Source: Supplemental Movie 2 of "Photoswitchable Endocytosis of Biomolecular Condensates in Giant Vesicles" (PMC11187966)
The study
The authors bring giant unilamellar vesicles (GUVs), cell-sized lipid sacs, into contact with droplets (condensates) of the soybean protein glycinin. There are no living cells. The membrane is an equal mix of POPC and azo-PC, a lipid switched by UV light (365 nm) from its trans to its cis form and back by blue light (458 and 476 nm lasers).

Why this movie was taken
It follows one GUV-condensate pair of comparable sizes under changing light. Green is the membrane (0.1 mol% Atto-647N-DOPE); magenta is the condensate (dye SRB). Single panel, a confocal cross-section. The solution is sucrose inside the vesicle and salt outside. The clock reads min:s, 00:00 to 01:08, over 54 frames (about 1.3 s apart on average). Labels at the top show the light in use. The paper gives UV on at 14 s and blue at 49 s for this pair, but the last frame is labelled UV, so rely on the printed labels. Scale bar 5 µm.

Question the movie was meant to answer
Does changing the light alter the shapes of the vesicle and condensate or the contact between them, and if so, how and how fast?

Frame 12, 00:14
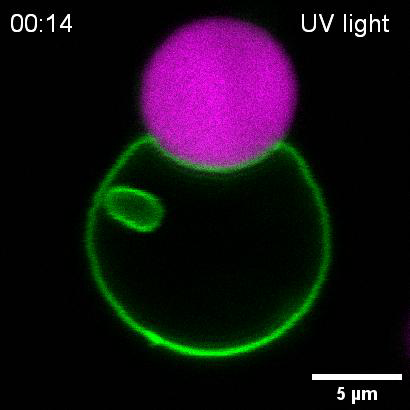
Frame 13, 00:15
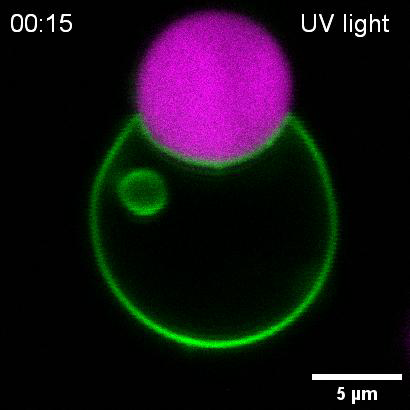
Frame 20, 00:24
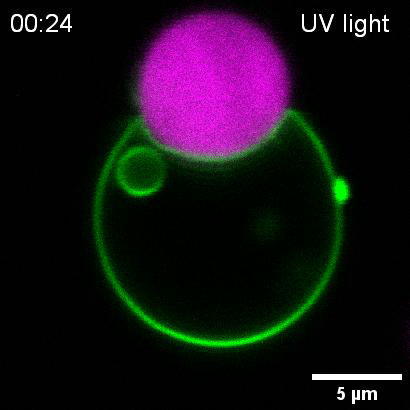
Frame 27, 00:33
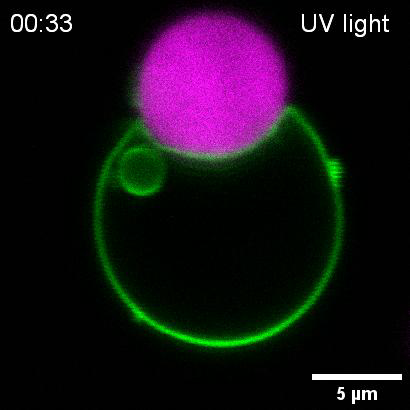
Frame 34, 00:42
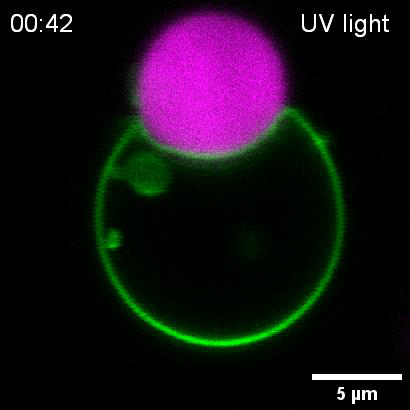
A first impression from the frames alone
Part of the light-made membrane area may go into an inward bud instead of the droplet contact, leaving wrapping incomplete while a reserve sits beside it. Seen: in the first full UV frame an elongated pocket about 3 µm long meets the side wall while the cup forms. It then rounds to about 2.7 µm and keeps that size for over 30 s beside a contact that stops near 8.5 µm. A narrow link or small body lies between it and the wall at 16, 34-36, 42 and 47 s. Calculated: a 2.7 µm sphere carries about 23 µm², roughly 4-5% of the starting vesicle area and about a third of the cup area. Inference: adhesion and budding may draw on the same new area, and a closed or very narrow neck, or favourable inward curvature, could lock lipid away from the droplet. Sucrose inside and salt outside, or protein adsorbed on one face, could favour inward curvature. A pre-existing internal vesicle drifting into focus is not excluded, since a faint lumen spot preceded UV.

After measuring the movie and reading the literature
Membrane pocket appears beside a partly wrapped droplet
When UV light expands this artificial membrane, a pocket about 2.5 micrometres wide appears inside the one vesicle filmed, probably folded from new membrane, but nothing shows that it is what stops the droplet being wrapped.

The tests that would decide this idea, a z-stack and dye recovery across the neck, cannot be run on this movie. The two indirect tests of whether the pocket limits wrapping both went against it.

The pocket itself is real, in one vesicle and at one of its two UV onsets. Before UV the upper-left lumen is empty in the imaged plane at eightfold gain. One frame later, as the droplet contact deepens, a 3.5 x 2.3 µm pocket touches the side wall; it rounds to about 2.5 µm and stays about 35 s. It holds no condensate dye. A link or small body sometimes lies between it and the wall, but no open mouth is resolved.

Its origin is inferred. In Movie S1, without droplets, pockets grow inward from the wall under UV and round up. Internal membrane signal rose above its dark range in 6 of 8 vesicles; in 3 or 4 of those 6 it returned there within three blue frames. The paper attributes inward folding to sucrose inside and salt outside. A UV-made bud is therefore favoured, at about 70%. A vesicle already inside and swept into view remains possible: 3 of 4 droplet movies opened show internal bodies before UV, and the second UV pulse here brings no comparable body beside the cup.

That it leaves wrapping incomplete is not supported. Contact reaches its plateau by about frame 13 and, without such a body in the plane, the second pulse gives 61-68 µm2 against 66-79 µm2 in the first. Figure 5b shows the same plateau, 0.78, twice, and for this size ratio that lies near the trend in Figure S7. These are weak controls, since the body may persist out of plane and the trend is scattered. Outer area plus contact rises about 17%, close to the expected 18%, so no area need be missing; but apparent volume also rises 14%, which exposes a slice bias.

The general idea is the paper's own: tubes form during and after engulfment and compete with the contact, as Figures 6 and S11 plot. Figure 2b prints this pocket without remark. Azo-PC budding is also known (PMC10625111). What remains is one uncommented case of a micrometre body lasting beside a partly wrapped droplet, although the authors' estimate favours adhesion more than tenfold. Whether it is attached, and whether it holds light-made area, is untested.

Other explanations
1. A pre-existing internal vesicle carried into the plane as the vesicle deforms, about 27%. For: 3 of 4 droplet movies have such bodies before UV, as do 5 of 8 S1 vesicles (nonzero dark signal); it survives at least 4 blue frames; no equivalent in the second UV pulse. Against: empty at x8 gain before UV, wall contact and elongation at first sight; diffusion over 1.3 s is estimated too small, although flow is not. 
2. Wrapping ends because area and wetting balance run out, bud incidental: about 85%, compatible with either origin. For: second-pulse contact 61-68 µm2 is not larger than the first (66-79); this pair has Rcond2/RGUV2 about 0.41 (from 4.15 and 6.5 µm) and plateau penetration 0.78, close to about 0.8 on the guide line of Fig S7 (read by eye), so it is not unusually poorly wrapped. Against: S7 scatter is wide, the first body's later fate is unknown and smaller bodies remain. 
3. Scan distortion of a round body at frame 12: under 5%; it is scanned in roughly 0.15 s (estimate). 
4. An engulfed small condensate: no magenta.

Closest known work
Nearest: PMC11187966 (source, opened to early Methods): same competition between contact area and inward stores; names nanotubes rather than a micrometre bud. PMC10625111 (opened, passages): 50 mol% azo-PC vesicles form micrometre buds within seconds of UV, slowly re-adsorbed; outward budding described, no droplet. PMC6096984 (opened, passages): F-azo drives reversible outward buds with neck-closure theory; no droplet. PMC8433588 (opened, passages): droplet wetting of tonoplast, budding competes with nanotubes; no light. PMC9965763 (abstract only). Left as new: one uncommented example of a micrometre body persisting beside a partly wrapped droplet.

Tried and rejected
Against my reading: (a) My first S1 count used fixed circles and was overstated as at least 5 of 7; on recheck those traces clearly support only 4 of 7. Re-fitting each vesicle per frame gives 6 of 8 rising, 2 of 8 not; in 2 of the 6 the later blue median still exceeds the dark range, so persistence in blue is not unusual and does not prove detachment. (b) Area budget: outer plus contact rises from about 535 to about 625 µm2, about 17%, already the paper's 18±2%; the body adds 3-4%, within error, so no area needs to be missing. The same outlines give volume up 14% (1165 to 1330 µm3), so the slice or outline is biased and the budget cannot decide. (c) Blue diameter 12.98 falling to 12.73 µm against dark 12.55 µm: larger, not smaller, so no lipid deficit is seen, though focus or incomplete back-switching could hide it. UV-phase circle fits in a check were partly corrupted and unused; a check gave no output and was rerun as 36; blue-phase condensate radii unused because brightness inflates them.

